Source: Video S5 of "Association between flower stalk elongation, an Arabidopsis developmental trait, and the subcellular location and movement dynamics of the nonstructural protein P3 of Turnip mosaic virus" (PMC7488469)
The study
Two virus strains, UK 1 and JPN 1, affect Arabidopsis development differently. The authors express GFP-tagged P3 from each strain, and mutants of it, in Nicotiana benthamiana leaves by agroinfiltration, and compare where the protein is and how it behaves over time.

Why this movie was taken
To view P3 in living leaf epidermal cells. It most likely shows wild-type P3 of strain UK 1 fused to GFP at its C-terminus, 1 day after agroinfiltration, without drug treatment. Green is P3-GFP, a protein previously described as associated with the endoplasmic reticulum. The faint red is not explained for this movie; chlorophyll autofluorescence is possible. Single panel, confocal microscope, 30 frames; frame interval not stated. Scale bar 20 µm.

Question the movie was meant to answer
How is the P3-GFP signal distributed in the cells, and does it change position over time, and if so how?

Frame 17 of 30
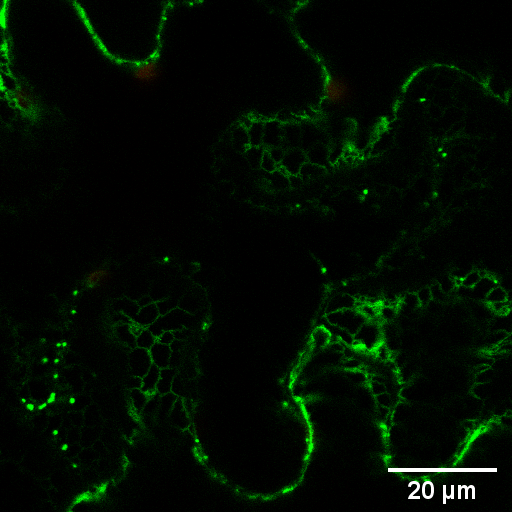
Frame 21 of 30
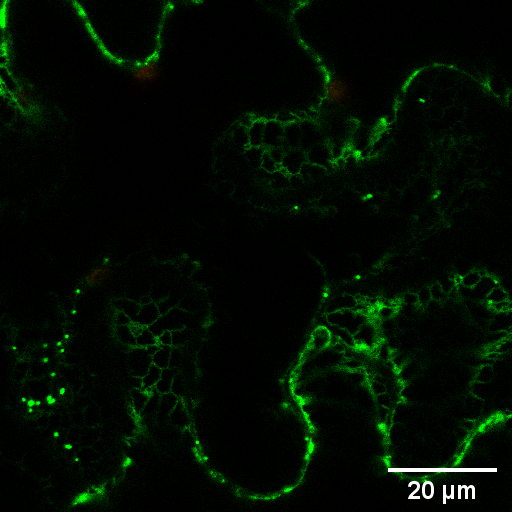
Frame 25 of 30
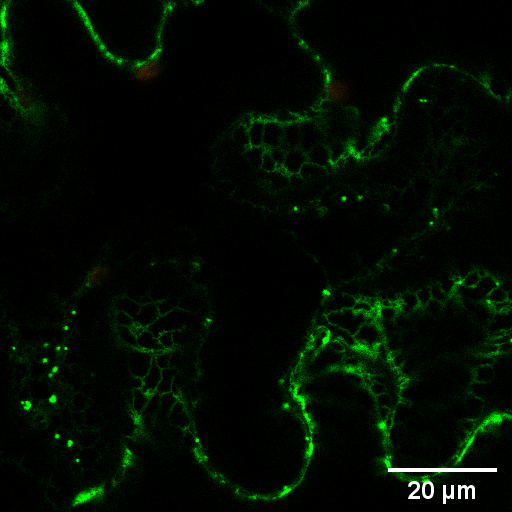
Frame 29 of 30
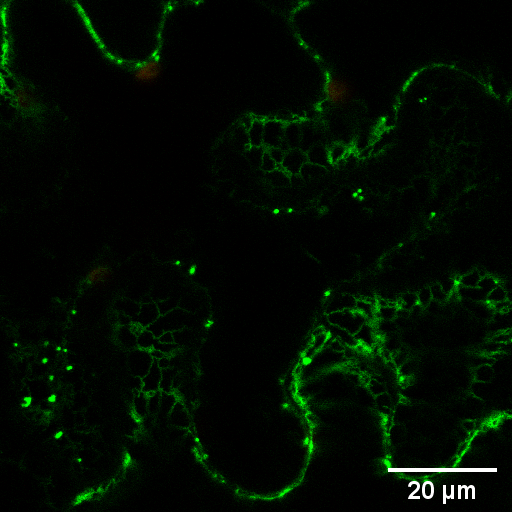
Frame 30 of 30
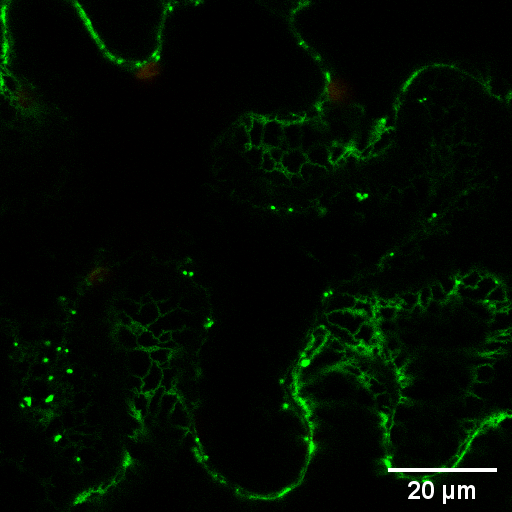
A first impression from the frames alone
A larger P3 body may condense from the loop rather than arrive as a finished body. Seen: one side of the loop head is thickened as a crescent at about 17-20, a bright spot is present at its head by 22, it looks elongated along the loop at about 24, and it is rounder and about 1.5 µm across by 27-30, larger than most travelling bodies. No incoming body is visible just before it appears. Inference: P3 in the loop membrane could gather locally into an inclusion, which then slides along. This would be a view of inclusion birth, whereas the notes treat it only as a body that appears and moves. Entry from another focal plane explains it equally well.

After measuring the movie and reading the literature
A viral protein body suddenly appears mid-loop
In one event in one cell, a large blob of viral P3 protein appears on a membrane loop between one frame and the next and slides away, but the earlier bright arc had already moved on, so the film cannot show whether the blob formed there or entered the focal plane ready-made.

The tests that would decide this, a z-stack and photoconversion or FRAP of the loop, cannot be run on this movie. What follows concerns one event on one loop.

P3 of Turnip mosaic virus, tagged with GFP, labels the ER network of leaf epidermis and bright bodies that ride on it. The first reader asked whether one larger body condenses out of a loop at a cell corner.

The body is real. It is absent in frame 21 and present in frame 22 on the right side of the loop head, waits three frames, then slides down the inner limb at about 1-2 µm per frame before slowing. It starts stretched along the membrane and becomes rounder (1.83 x 0.99 to 1.61 x 1.36 µm), and exceeds the 95th percentile of compact regions.

The claimed sequence does not hold. The crescent at 17-20 moves clockwise round the head, passes the later body site at frame 18 and fades. Signal at the site falls for three frames, then jumps by about 5,400 units and plateaus. No growing intermediate is seen.

Could it have arrived ready-made? Thirteen of 661 strong detections had no spot above threshold within 8 px one frame earlier, and Fig S3A shows a particle fading from view. But within 20 px the count is 0 of 661, only 2 of the 13 had no weaker spot within 30 px, and none is as bright. Among 183 equally bright detections, this is the largest one-frame rise. Arrival remains the simplest account, at about 60%, on the abruptness and the moving crescent rather than on precedent.

Could it have condensed? Head signal stays flat while the body gains about 4.8k and flanking arcs lose. A control removes most of this support: surrounding signal also fell in 12 of 13 other appearances, and the head lost as much at frame 13 with no body appearing. Clipping hides part of the gain. I give condensation about 25%.

The paper reports mobile medium-sized UK 1 bodies at 1 day and, at population level, ER signal giving way to growing aggregates (Fig 1i). It does not, in what I read, describe a single body forming; Figs 2, 6, S2, S3 and S4 do not show it. PMC4876836 shows ER exchange of protein-body content in the same host, so transfer is plausible, not shown, for P3. None of 229 bright-body detections in three other movies appeared in one frame, though none was a true repeat.

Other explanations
1. Local condensation from loop membrane (about 25%). FOR: head total is flat (mean 46.0k in frames 20-21, 46.7k in 22-24) while the body disk gains about 4.8k and the rest of the head falls 37.1k to 32.9k, with loss in the arcs flanking the spot; the body starts elongated and rounds up. AGAINST: the budget test does not discriminate. In the 13 other appearances surrounding signal also fell in 12, and the box-to-disk gain ratio for the loop (0.55) lies within their range, -0.37 to 1.70 (many of these boxes contain moving neighbours). Rest-of-head falls just as much at frame 13 (-4,053 against -4,117) with no body appearing. No growing intermediate; at 0.78 s per frame (Fig S3; assumed here) assembly would be nearly complete in one interval.
2. Merger of the travelling arc or small bodies, partly out of plane (about 10%). FOR: two-body contacts occur nearby. AGAINST: none seen at the loop.
3. Membrane fold seen edge-on (about 5%). AGAINST: by 27-30 it is a saturated compact object moving as a unit.
Chloroplast signal excluded: red 0.5 grey levels or less.

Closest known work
PMC7488469 (opened; nearest): same protein and apparently the same movie; ER-linked mobile bodies and population-level growth of aggregates as ER signal falls. Left as new: only the timing of one body appearing on one loop, not its cause.
PMC4876836 (passages opened): protein bodies in N. benthamiana leaves form in the ER, exchange content through it (GFP photoconversion) and move on actin. Makes ER-to-body gathering plausible and gives the decisive test; differs in using ELP/HFBI/Zera fusions, not viral P3.
PMC6083906 (abstract opening only): reovirus inclusions form by collections of ER tubules and vesicles; different virus and host.
PMC2891837, PMC3325209 (not opened): P3N-PIPO in cell-to-cell movement; no P3 body formation in the openings shown.

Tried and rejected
Continuity of crescent and body: rejected, the crescent travels and fades first. In-plane arrival along the loop: no body upstream in frames 20-21. Arrival of the body descending the strand above: it stops near y 290 and is still there in frames 20-24. Budget as evidence for condensation: withdrawn after the control on 13 other appearances and on bodiless frames. "One-frame appearance is common" as a general claim: narrowed, it holds for smaller bodies at 8 px, not at 20 px and not for bodies this bright. Censored Gaussian fit: amplitudes unstable, 367 to 1,204. Literature searches gave no live record of a single P3 inclusion forming.

